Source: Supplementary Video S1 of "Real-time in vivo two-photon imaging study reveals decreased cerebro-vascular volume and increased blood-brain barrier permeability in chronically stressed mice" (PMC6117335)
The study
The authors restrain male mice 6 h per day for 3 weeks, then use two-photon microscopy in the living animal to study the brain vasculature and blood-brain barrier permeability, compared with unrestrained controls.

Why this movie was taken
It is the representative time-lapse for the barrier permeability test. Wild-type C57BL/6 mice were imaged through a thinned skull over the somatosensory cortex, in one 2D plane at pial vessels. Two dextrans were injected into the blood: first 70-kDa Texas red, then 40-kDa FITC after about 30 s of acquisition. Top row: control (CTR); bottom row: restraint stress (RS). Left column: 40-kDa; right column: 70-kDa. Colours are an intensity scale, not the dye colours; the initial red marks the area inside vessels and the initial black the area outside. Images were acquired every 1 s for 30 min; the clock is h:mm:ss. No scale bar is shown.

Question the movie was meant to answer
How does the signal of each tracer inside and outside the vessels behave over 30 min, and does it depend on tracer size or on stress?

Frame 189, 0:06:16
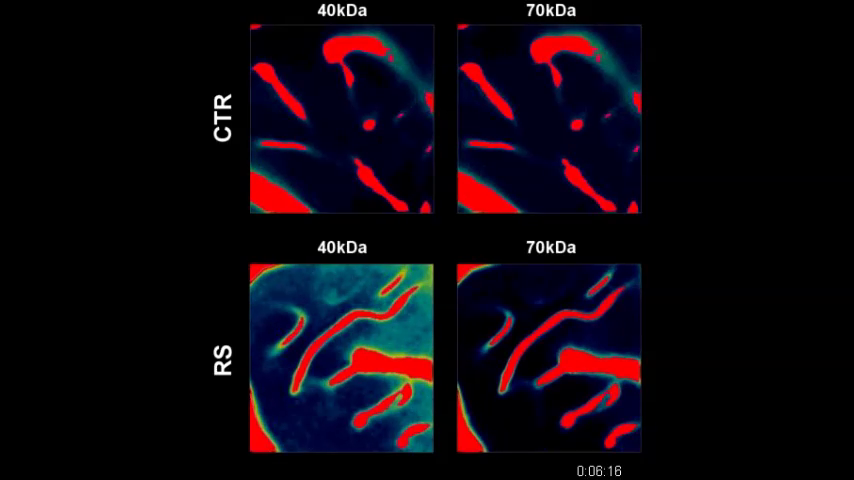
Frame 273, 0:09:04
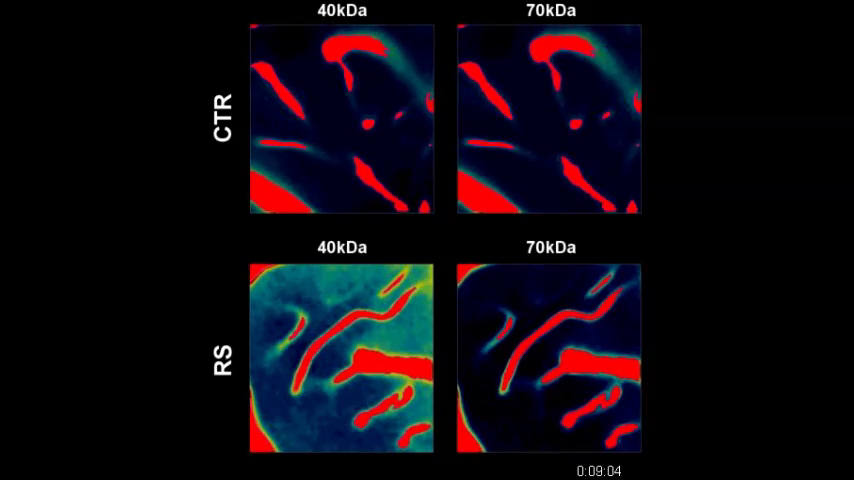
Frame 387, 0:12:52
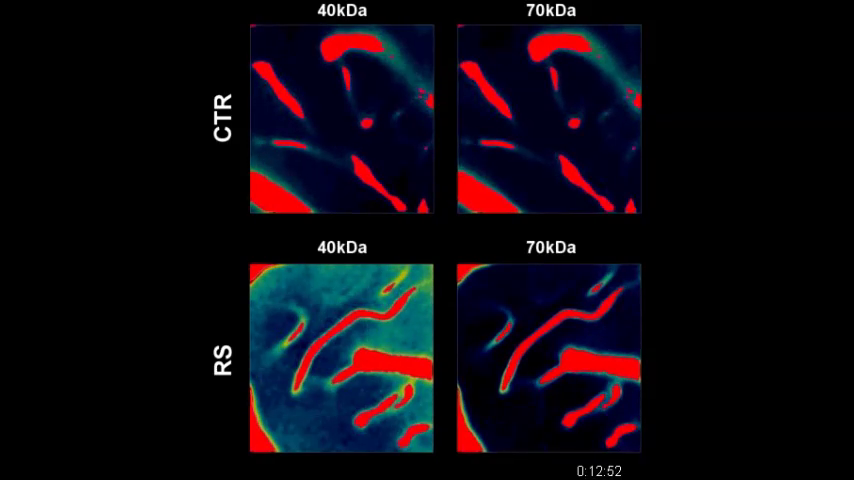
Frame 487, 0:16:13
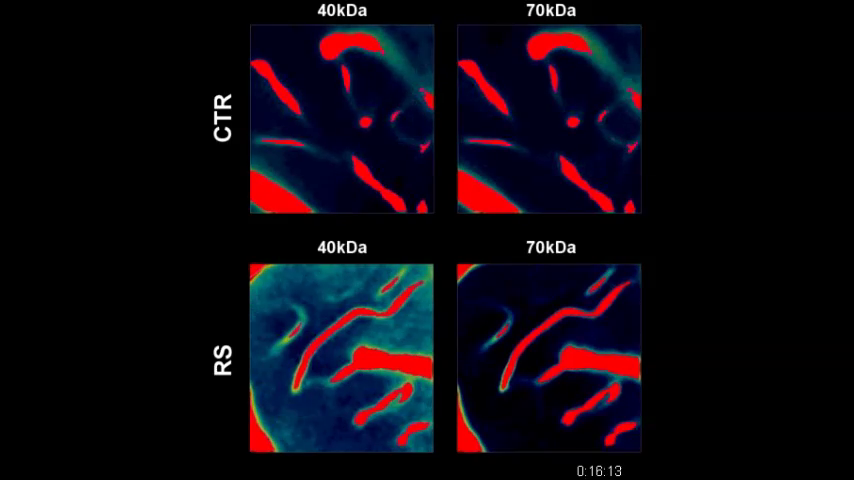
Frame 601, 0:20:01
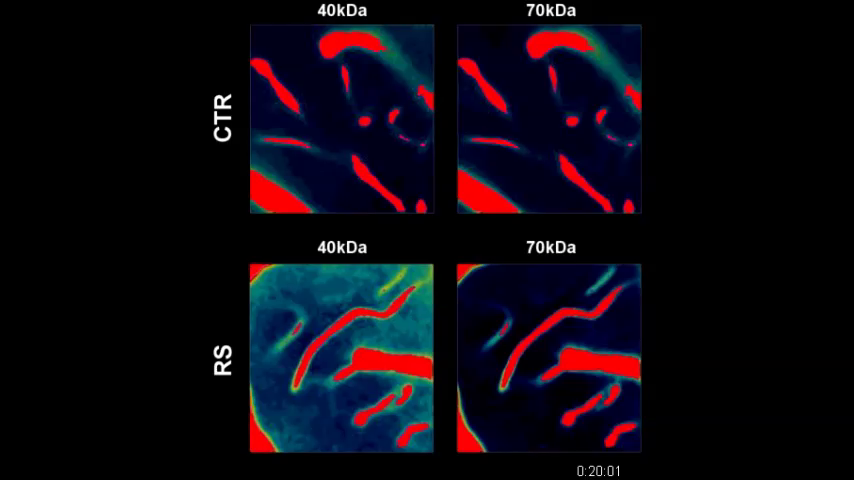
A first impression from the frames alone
40-kDa dextran fills the space out of distance order, leaving dark pockets against two perfused vessels. The frames show haze running along the upper tissue toward the far corner and faintly, patchily lightening the lower tissue, while pockets beside the long vessel's lower half and inside the far-side vessel's hook stay darkest to the end. Some of the brighter tissue lies farther from the apparent source side. Simple diffusion from one side through a uniform medium should fill roughly by distance, and leaky local walls should give halos, not dark flanks. My inference is that the plane cuts different compartments, for example tracer-rich subarachnoid or perivascular fluid beside tissue or a sheath that excludes dextran, or that tracer is removed locally beside these vessels. A source above or below the plane, or shading by overlying structures, could look similar.

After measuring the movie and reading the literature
Leaked tracer leaves lasting dark pockets beside vessels
In the one stressed mouse shown, leaked dextran mostly arrived in distance order but settled into a fixed bright-and-dark pattern, perhaps because the thin imaging plane cut through haze that is patchy and uneven in depth.

The cause of these dark pockets is untested here: there is no z-stack over time, no label for pia or astrocyte endfeet, and only one stressed animal. What follows is one mouse, one plane and three pockets.

When tracer leaks from vessels into open tissue, near places should fill first and differences should then fade. The first reader thought the haze broke that rule. It breaks half of it.

The pockets are real. All three stay 17-38 index units below lower-left tissue from 10 to 29 min, with block-to-block scatter of about 2. They are not uniquely dark: one is darker than lower-middle tissue, one equals it and one is slightly brighter.

Arrival is mostly ordinary. Distance from the upper-right corner predicts half-rise time correctly in 3,078 of 3,393 tile pairs, and also within the far half (rho 0.74-0.77). Exceptions exist: 4 of 16 pocket comparisons are out of order, three of them for the pocket right of the long vessel. The level finally reached obeys distance less well (2,652 of 3,393) and not at all in the far half. Once formed, the map stays (rho 0.95).

Published 70-kDa diffusion would smooth a 20-um pocket within a minute in open tissue, so something must hold the pattern (inference). I favour, at about 50%, a plane that cuts patchy haze uneven in depth. Late on, haze brightens in 95% of tissue pixels when a thin vessel fades from focus, while other vessel edges shift the opposite way. The paper's 3D view shows patchy green clouds with the box at their margin. Against this, focal sensitivity is proportionally the same in and out of pockets, so it does not explain why these places are dark. Unequal accessible volume is the main rival.

Shading is less likely but open. Vessel glow is not reduced at the dark left flank, and pockets are brighter late than during the rise at equal right-tissue brightness; that gap shrinks when focus is better matched. The same areas are dim in the 70-kDa panel. A sheath or local removal is unlikely because no dark rim is seen at the wall.

The paper prints the pattern in Fig 4A and I found no comment on it; it measures five 25-um regions in each of three mice per group. The nearest work opened shows CSF dextran held above the glia limitans. This is a modest, plausible new case of uneven tracer haze. Its practical point is that leak values in such a field depend on region placement and focus.

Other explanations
1. Unequal accessible volume or a lateral barrier within one layer (about 22%). For: fixed map; flat-floored pockets. Against: nothing decisive; untested, no tissue label.

2. Optical shading by overlying structures (about 12%). The decisive test, an evenly spread label, cannot be run. For: the same areas are dim in the 70-kDa panel (rho 0.92-0.94), and weakly so before much leak (0.50-0.60 with early 70-kDa); the authors themselves correct pial-vessel shadow in their structural stacks. Against: early 70-kDa glow is as strong at the dark left flank (166, 47, 19) as at the upper top (160, 44, 25), though the lumen is saturated. At equal right-tissue brightness, pockets are brighter late than in the rise: 40/44/42 against 62/74/82 at index 150. With the closest focus available (index 190) the gap shrinks to 60/75/72 against 75/87/93, so focus explains part of it possibly.

3. Steady leak sources plus vascular sinks, including one near the large lower-left vessel (about 10%). For: lower-left tissue ends brighter than nearer tissue. Against: it is among the last to fill (5.62 min).

4. Dextran-excluding sheath or local removal at the long vessel (about 5%). Against: signal falls from the wall and is flat from about 5 to 10 px (left 81-77-79, right 103-99-99), with no dark rim; equally dark tissue lies elsewhere. Limit: a sheath thinner than the glow would be hidden.

5. Display artefact alone: about 1%.

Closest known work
Nearest: PMC12504616 (passages opened). 10-kDa dextran put into CSF stays in the subarachnoid space above the superficial glia limitans under two-photon imaging through thinned skull. Same: an anatomical boundary confines dextran at the brain surface. Differs: tracer in CSF, no leak from blood, boundary labelled.

PMC6117335 (source, opened): same data, prints the pattern without analysing it.
PMC13661524 (passages opened): leak raised in the subpial volume but not the capillary bed in Huntington's mice. Same: depth-dependent leak. Differs: 376-Da dye, other disease.
PMC12543165 (passages opened): states that non-homogeneous tissue can give spatially varying diffusion of leaked tracer. Differs: 4-kDa dextran, z-stacks, no stress.
PMC11291892 (passages opened): a thin membrane separates spaces around pial vessels from the subarachnoid space. Differs: CSF tracer.
PMC5578736 (passages opened): diffusion coefficients only.

Left as new: the measured split between ordered arrival and unordered final level for blood-borne 40-kDa dextran in one stressed mouse.

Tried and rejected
- Out-of-order arrival as the main claim: rejected as a general rule (3,078 of 3,393 tile pairs in order), kept as a minor exception (4 of 16 pocket comparisons).
- Pockets as the single darkest tissue: rejected; only P1 is darker than all three lower regions.
- Seeding distance from the earliest pixels: weaker (rho 0.63) because its seed fell on vessel glow (centroid y90, x116).
- Sheath or sink at the long vessel: no dark rim.
- Shading: not favoured, not excluded.
- Late dips and rises as biology: they track focal signal in a thin vessel (r -0.89).
- Pattern already present before leak: the 40-kDa panel is at the display floor before injection; early background predicts the late map weakly (40-kDa rho 0.35-0.39; 70-kDa 0.50-0.60).
- 70-kDa panel as independent check: cannot separate leak from bleed-through.
- Fixed-map test by one component (99.8% of power) is uncentred and therefore generous; not relied on.
- A check and part of a check failed on code errors and were redone in checks.

